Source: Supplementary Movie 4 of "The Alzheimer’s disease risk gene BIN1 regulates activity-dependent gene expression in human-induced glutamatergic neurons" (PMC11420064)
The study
The authors use isogenic human induced pluripotent stem cell lines, wild type or CRISPR-edited in BIN1, and make cerebral organoids and nearly pure neuronal cultures from them to test what BIN1 does in human neurons.

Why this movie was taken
It is one of a pair comparing calcium in wild-type (Movie 3) and BIN1 knockout (Movie 4) cultures. The knockout assignment follows the order in the shared caption; no label in the frames confirms it. The cells are neurons made by inducing ASCL1 in neural progenitors, at 4 weeks of differentiation; human cortical astrocytes were added to these cultures as support, so not every cell need be a neuron. Cells are loaded with Oregon Green BAPTA, a calcium dye (shown in grey, brighter when calcium rises). No stimulus is mentioned. Single panel, 1000 frames, played at 100 frames per second; about half of the frames in the file are distinct. The real frame interval and scale are not given.

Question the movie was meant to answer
How does calcium behave over time in individual cells and across the field in BIN1 knockout cultures, and does it differ from wild type?

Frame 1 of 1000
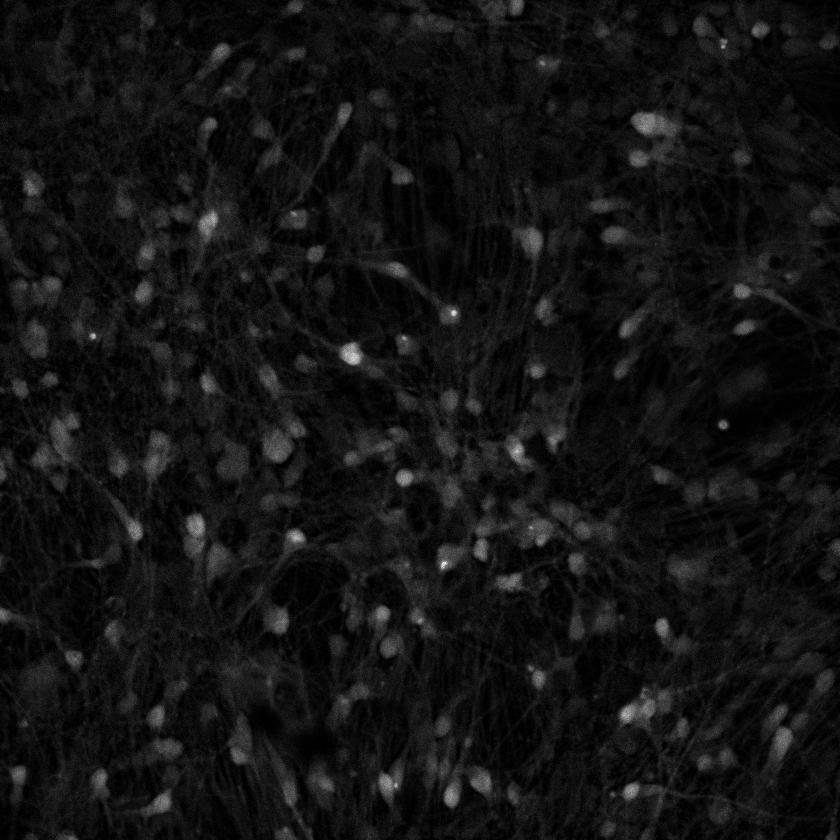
This is a dense human culture in which ASCL1-induced neurons, four weeks old and presumably lacking BIN1, grow among supporting astrocytes. Many cells have small oval somata tapering into one or two long processes, as expected of young neurons, and those processes weave a fine mesh between them. The broader, fainter cell bodies could be astrocytes, though shape alone cannot settle it, and some may simply lie out of focus.

Neurons hold cytosolic calcium near 100 nM by pumping it out or into stores. When a neuron fires, voltage-gated channels, including L-type channels, admit calcium faster than it is cleared, so Oregon Green BAPTA brightens abruptly and then fades. Astrocytes usually produce slower rises, largely from internal stores. BIN1 shapes and traffics membrane, and in heart muscle it helps deliver L-type channels to the surface, so its loss could plausibly alter calcium entry. With no stimulus mentioned, the recording tests spontaneous activity and whether cells act alone or together.

Most somata here are dim to moderate, consistent with rest, while a few scattered ones are much brighter. Those may be mid-transient, chronically calcium-loaded, or just richer in dye; the tiny intense spots within some somata are probably dye trapped in organelles. Only change over time can separate these.

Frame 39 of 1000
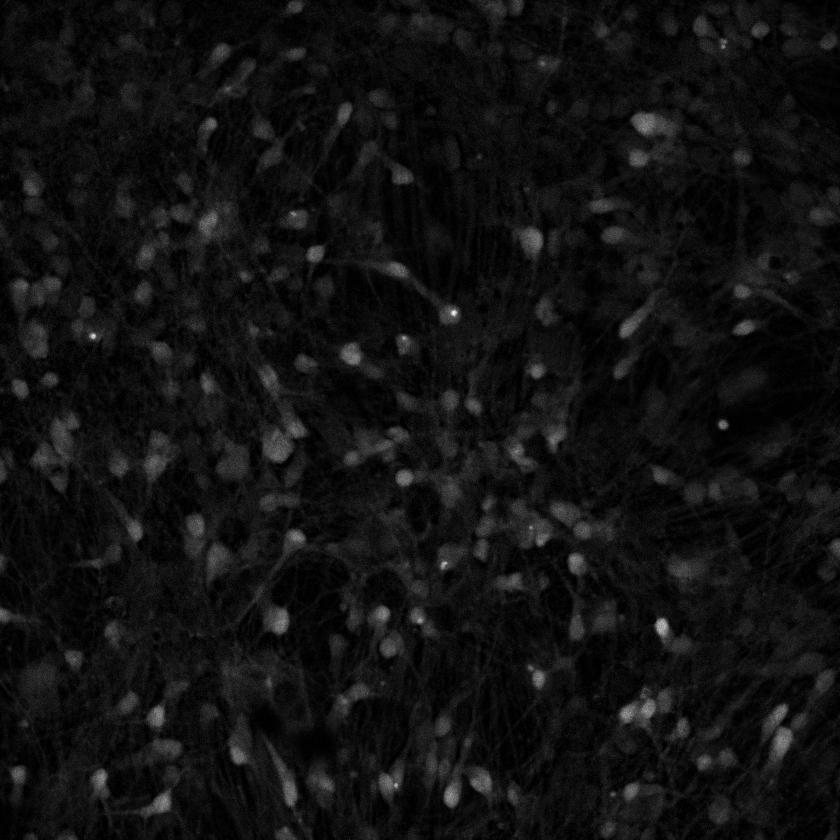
The movie opens inside a shared burst. Between frame 1 and about frame 7 calcium climbs across the fine process mesh and in many scattered somata, including the round neuron below the central pair, the upper-right pair and an oval soma in the lower right; the mean signal of the whole field peaks about a quarter above its later resting level and loses half of that rise by about frame 15. The brightest central soma is already high at frame 1, so it was recruited before the recording began. It holds its signal through about frame 7, then falls markedly by frame 20 with its long process, so this cell was mid-transient rather than simply rich in dye. Pumps and exchangers are probably removing calcium that entered during firing.

Recovery differs between cells. The lower-right oval soma reaches its peak by about frame 14 and stays high, and a small tapered soma above the central pair fires a second time around frames 23 to 27. Bleaching or a focus shift would not produce these opposite changes. Some intense spots stay steady, supporting trapped dye. Without wild type alongside, none of this can be assigned to BIN1 loss.

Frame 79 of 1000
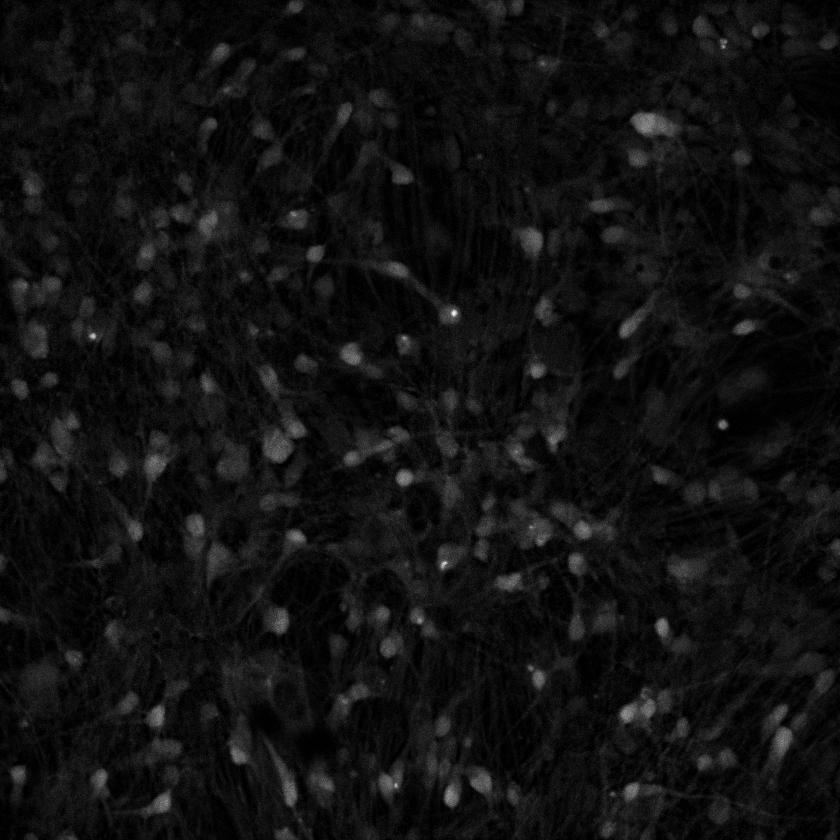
Individual neurons are now producing brief calcium transients at different times, rather than firing as one population. A soma below the centre, with a long process, brightens by frame 46, peaks around frame 52, then declines and is near its starting level by frame 72. This complete rise and fall fits a short bout of spikes opening voltage-gated channels, followed by clearance. A round neuron to its right peaks around frame 59, and the soma around one steady intense spot swells in signal around frames 59 to 66. Near the upper right, a cell touching a persistently bright soma is brighter by frame 79, while a bright oval soma at the lower right has dimmed.

Most cells hold steady, so this stretch offers no support for a field-wide burst. The staggered peaks could reflect intrinsic excitability or sparse, weak synaptic drive; calcium imaging alone cannot separate these. The persistently bright somata may have elevated resting calcium or more dye.

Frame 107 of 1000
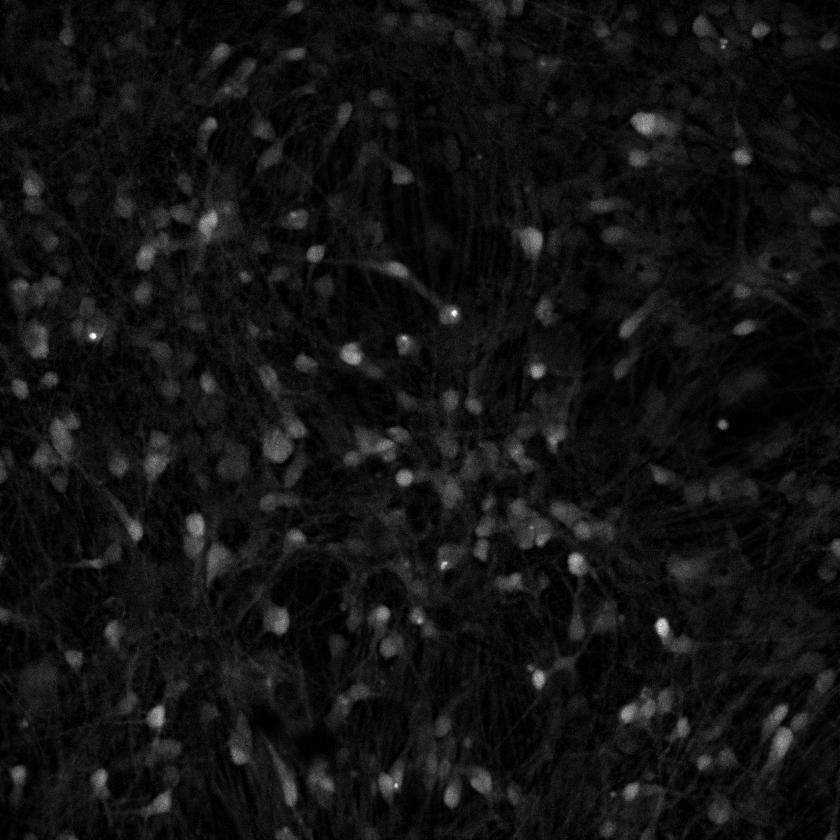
Many neurons now fire together. Between frames 88 and 93, calcium jumps in scattered somata and across the fine process mesh, including the paired central cells and the round neuron below them. The upper-right pair and one small soma right of centre had already brightened by frame 84, so local activity preceded the burst, though nothing shows that either was the trigger. The isolated bright spot at the right and many somata barely change, which argues against a lamp flicker.

The near-simultaneous onset suggests recurrent synaptic excitation, probably glutamatergic, recruiting connected neurons until they spike and open voltage-gated channels. The mesh dims steadily to frame 107 while several somata stay elevated, either because thin processes, with more membrane per volume, clear calcium faster or because those somata keep firing. A lower-right soma keeps brightening to frame 107, perhaps through continued firing.

The staggered transients described earlier therefore look like activity between shared bursts. This burst peaks about 90 frames after the one that opened the movie.

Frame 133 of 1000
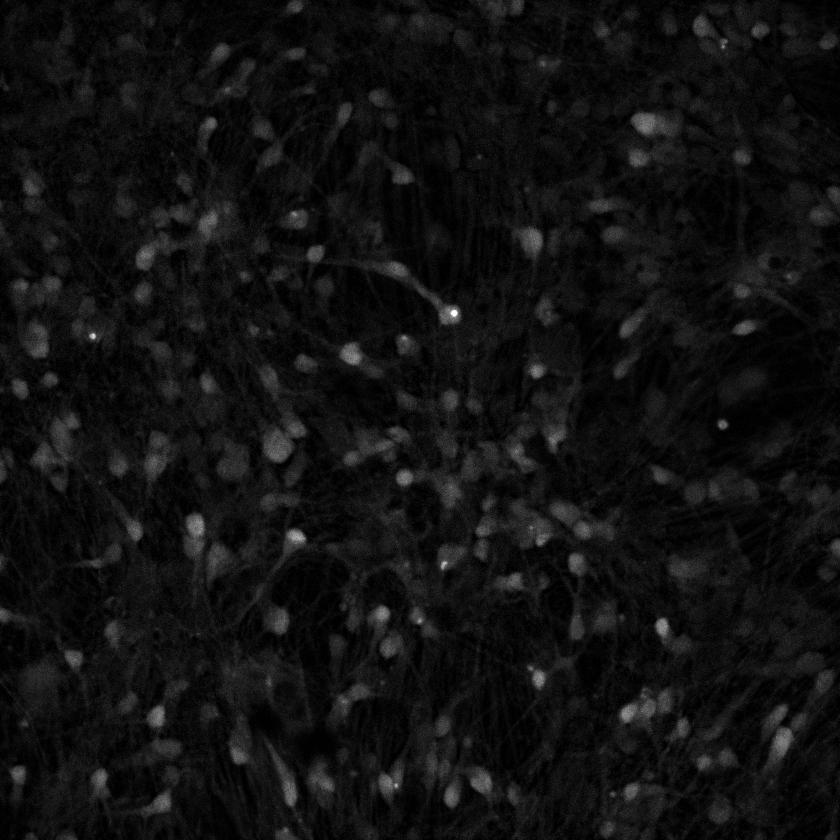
The network is recovering from the shared burst while two neurons fire out of step with it. Calcium falls in many somata, including a round cell near the centre, the bright soma right of and below centre, and the upper-right cell on a thin vertical process. Some somata clear calcium more slowly than the mesh, either because they have more volume per membrane area or because they go on firing.

Against this decline, the soma below centre brightens by frame 120, peaks around 124 to 129 and eases by 133, its long process lighting up with it. The central soma with the intense spot at the end of the thick process then rises from about frame 127, together with that process, and is still high at 133. Spikes spreading into the processes would fit both.

The soma below centre is the cell that peaked separately near frame 52, so it may be intrinsically active or have delayed synaptic drive. The other neuron also joined the shared burst, so one cell can fire both with the network and alone. The lower-right oval soma holds a flat high signal to about frame 121, then falls quickly, which fits prolonged firing that stops better than slow clearance.

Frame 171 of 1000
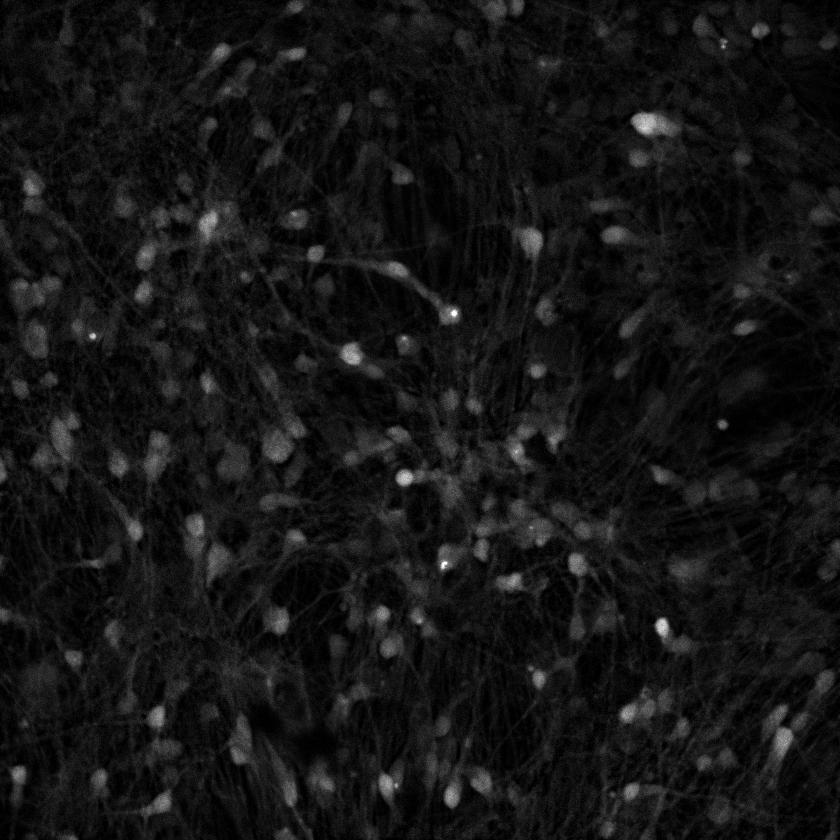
The network fires another full shared burst between frames 165 and 171, with calcium rising in the fine process mesh, the central paired cells and the round neuron below them. Many other somata and the isolated spot at the right barely change, so this is selective recruitment again. The previous burst began about 76 frames earlier, and its peak came about 90 frames after that of the burst that opened the movie, hinting at a loose rhythm. Such spacing could reflect recovery of transmitter release or decay of a slow potassium current after each burst, though nothing here tests either.

Before the burst, the two out-of-step neurons recover: the soma below centre fades by frame 146, and the one with the intense spot eases. The upper-right pair and the lower-right oval soma then brighten together by about frame 157, and another small lower-right soma by 165. The pair also brightened before the previous burst, so it may be an early recruit, but leading does not prove driving.

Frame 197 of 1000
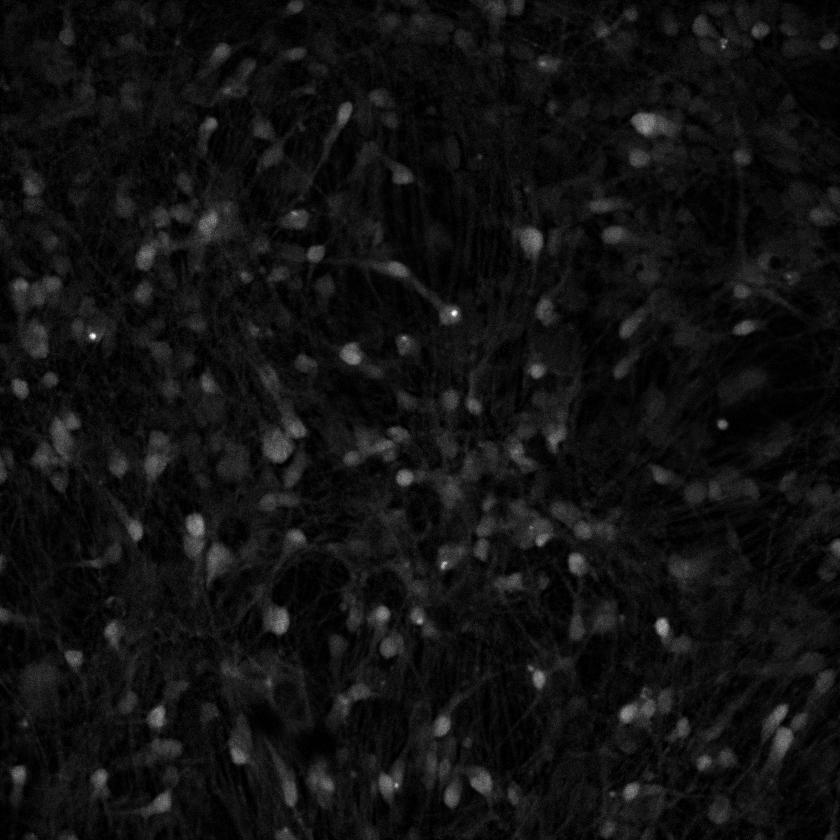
The network is clearing calcium from the shared burst, and again the fine processes recover sooner than some somata. The mesh is fading by about frame 180. The round neuron below the central pair loses most of its rise by about 183, while the brighter cell of that pair declines gradually through frame 197. The upper-right pair also dims, which fits a transient rather than only heavy dye loading.

A tapered neuron above and left of centre rises from about frame 175 and stays elevated to 197, its long process lit too. It may be receiving delayed excitation or firing for longer. The soma below centre that fired alone after the two earlier bursts stays quiet through 197, so its delay is already longer than before.

Two intense spots change in opposite directions, so not all are steady trapped dye. Dye-filled organelles may be moving through focus, or the surrounding soma's calcium may contribute.

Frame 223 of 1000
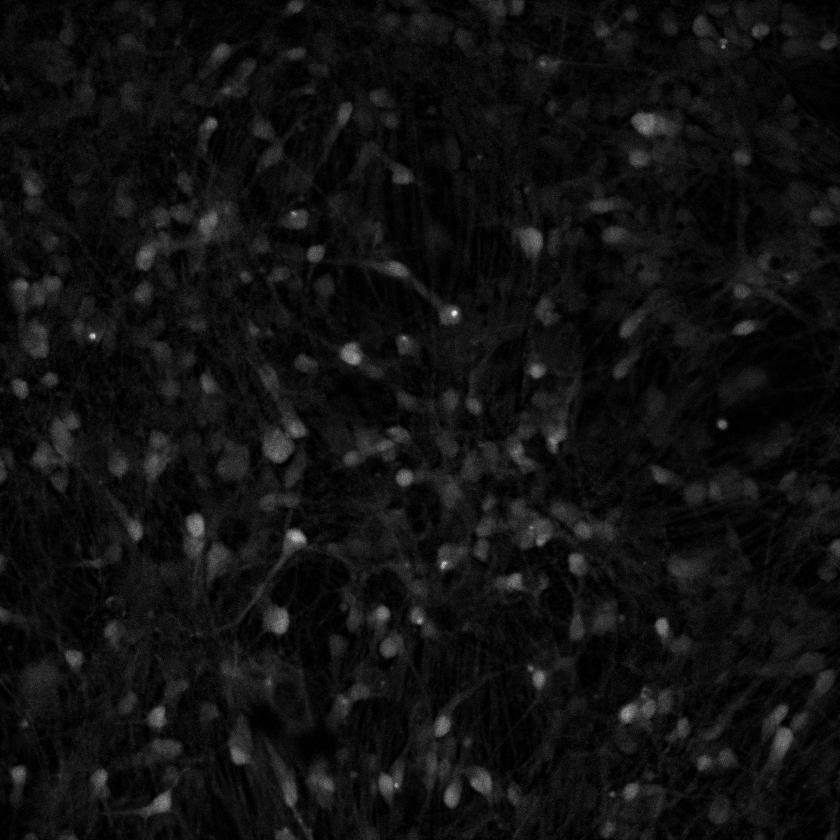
Single neurons again fire out of step while the rest of the culture keeps clearing calcium from the shared burst. A soma below and left of centre starts to brighten around frame 214 and climbs through 223. Its processes light up too, one running down and away from the soma, another arching around the dark gap beside it, as expected if spikes spread through the neurites and open voltage-gated channels along them. Right of centre, another soma and its upright process brighten around frames 210 to 214 and fade by 223, a shorter bout.

The tapered neuron above and left of centre dims along with its process, so its prolonged response is ending. One cell of the lower-right pair falls as well. The mesh shows no shared jump, so these bouts do not recruit the network, perhaps because inputs are too sparse or synapses have not recovered.

The neuron below and left of centre is the one that fired alone near frames 52 and 124. Its delays from burst onset are now about 40, 34 and 51 frames, which argues against a fixed relay and leaves intrinsic firing possible.

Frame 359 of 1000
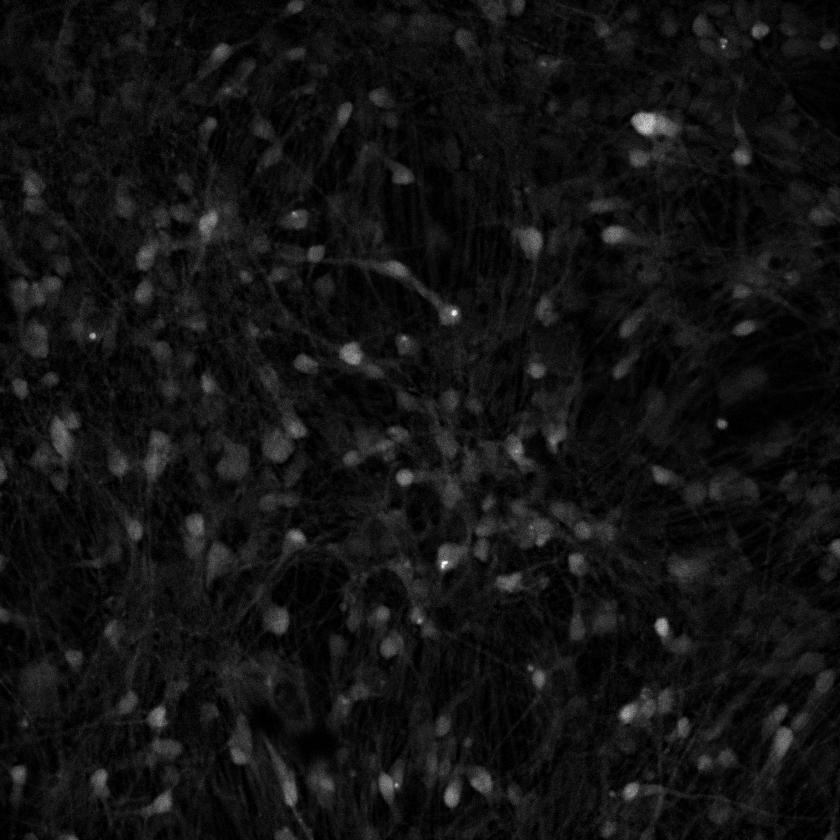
The network fires a full shared burst between frames 247 and 257 and is entering another by 359. In the first, calcium rises in the fine process mesh, the central paired cells, the round neuron below them and the neuron below and left of centre, about 84 frames after the previous onset. The mesh has lost half its rise by about 269. The upper-right pair brightens from about 229, sags, and rises again with the burst. It then leads once more, rising by 345 before the burst that starts near 357 to 359, so early recruitment looks more consistent, though still not proof that it drives the network.

Between bursts, single neurons fire alone. The neuron below and left of centre recovers, then brightens again at about 327, peaks near 339 with its long process lit, and falls by 353. The lower-right oval soma dims by 301 to 320 and is high again around 339 to 349. The tapered neuron above and left of centre fires at 329, some 80 frames after burst onset, far later than last time. About 110 frames separate the two bursts, so whatever sets the interval, such as recovery of synapses or excitability, is variable.

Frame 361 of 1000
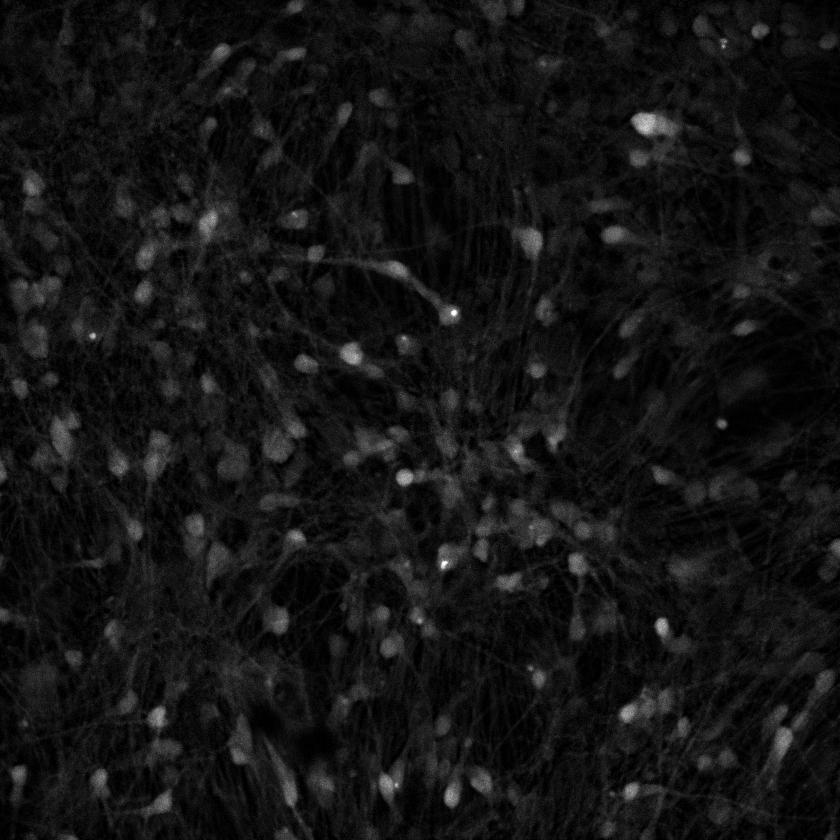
The shared burst that was starting at 359 now spreads through the network. Within about one distinct frame, calcium rises in the fine process mesh, and the upright processes right of centre and the curved ones around the lower dark gaps become clear. The round neuron below the central pair brightens together with a short process, as it did in every earlier shared burst. A right-of-centre soma and a branched neuron below it also rise, their neurites lit, and a cluster left of the round neuron gains signal.

The abrupt, widespread onset fits synaptic recruitment followed by spikes opening voltage-gated channels; slow release from astrocyte stores would not normally look like this. The upper-right pair, already high, hardly changes, and many broad somata and the isolated spot at the right stay steady, so recruitment is again selective.

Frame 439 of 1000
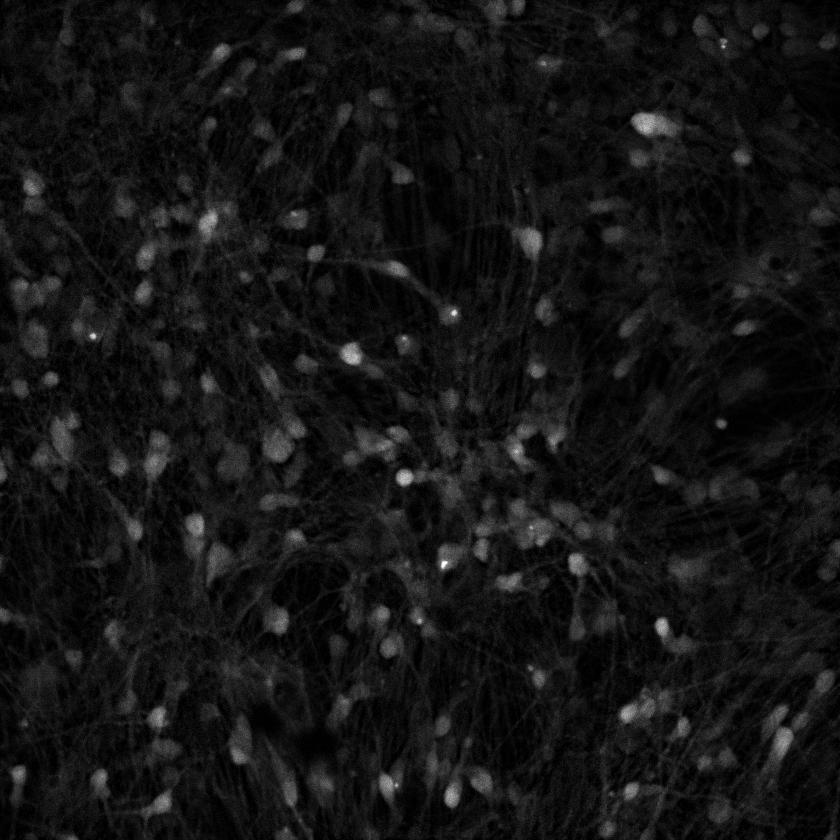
The network clears one shared burst and then fires another, caught at frame 439. Calcium is low in the mesh by 387 and has eased in the central paired cells and the round neuron below them. All three are still low at 426 and high again at 439, along with the upper-right pair, while the isolated spot at the right stays steady. The onset, near 430, comes about 72 frames after the last, much sooner than the 110 frames before it. A slow recovery step such as vesicle replenishment could set a minimum wait, with chance or early-firing cells deciding when the next burst comes. The upper-right pair rises only at about 437, so this time it does not lead.

Between bursts, a right-of-centre soma brightens by 374 to 387, and the neuron below and left of centre peaks near 387 with its process lit, fading by 413. This neuron has now fired alone after several bursts at differing delays, once just before a burst and once with one, favouring loosely coupled or intrinsic firing over a fixed lag. A neuron farther left brightens by 413 and stays high.

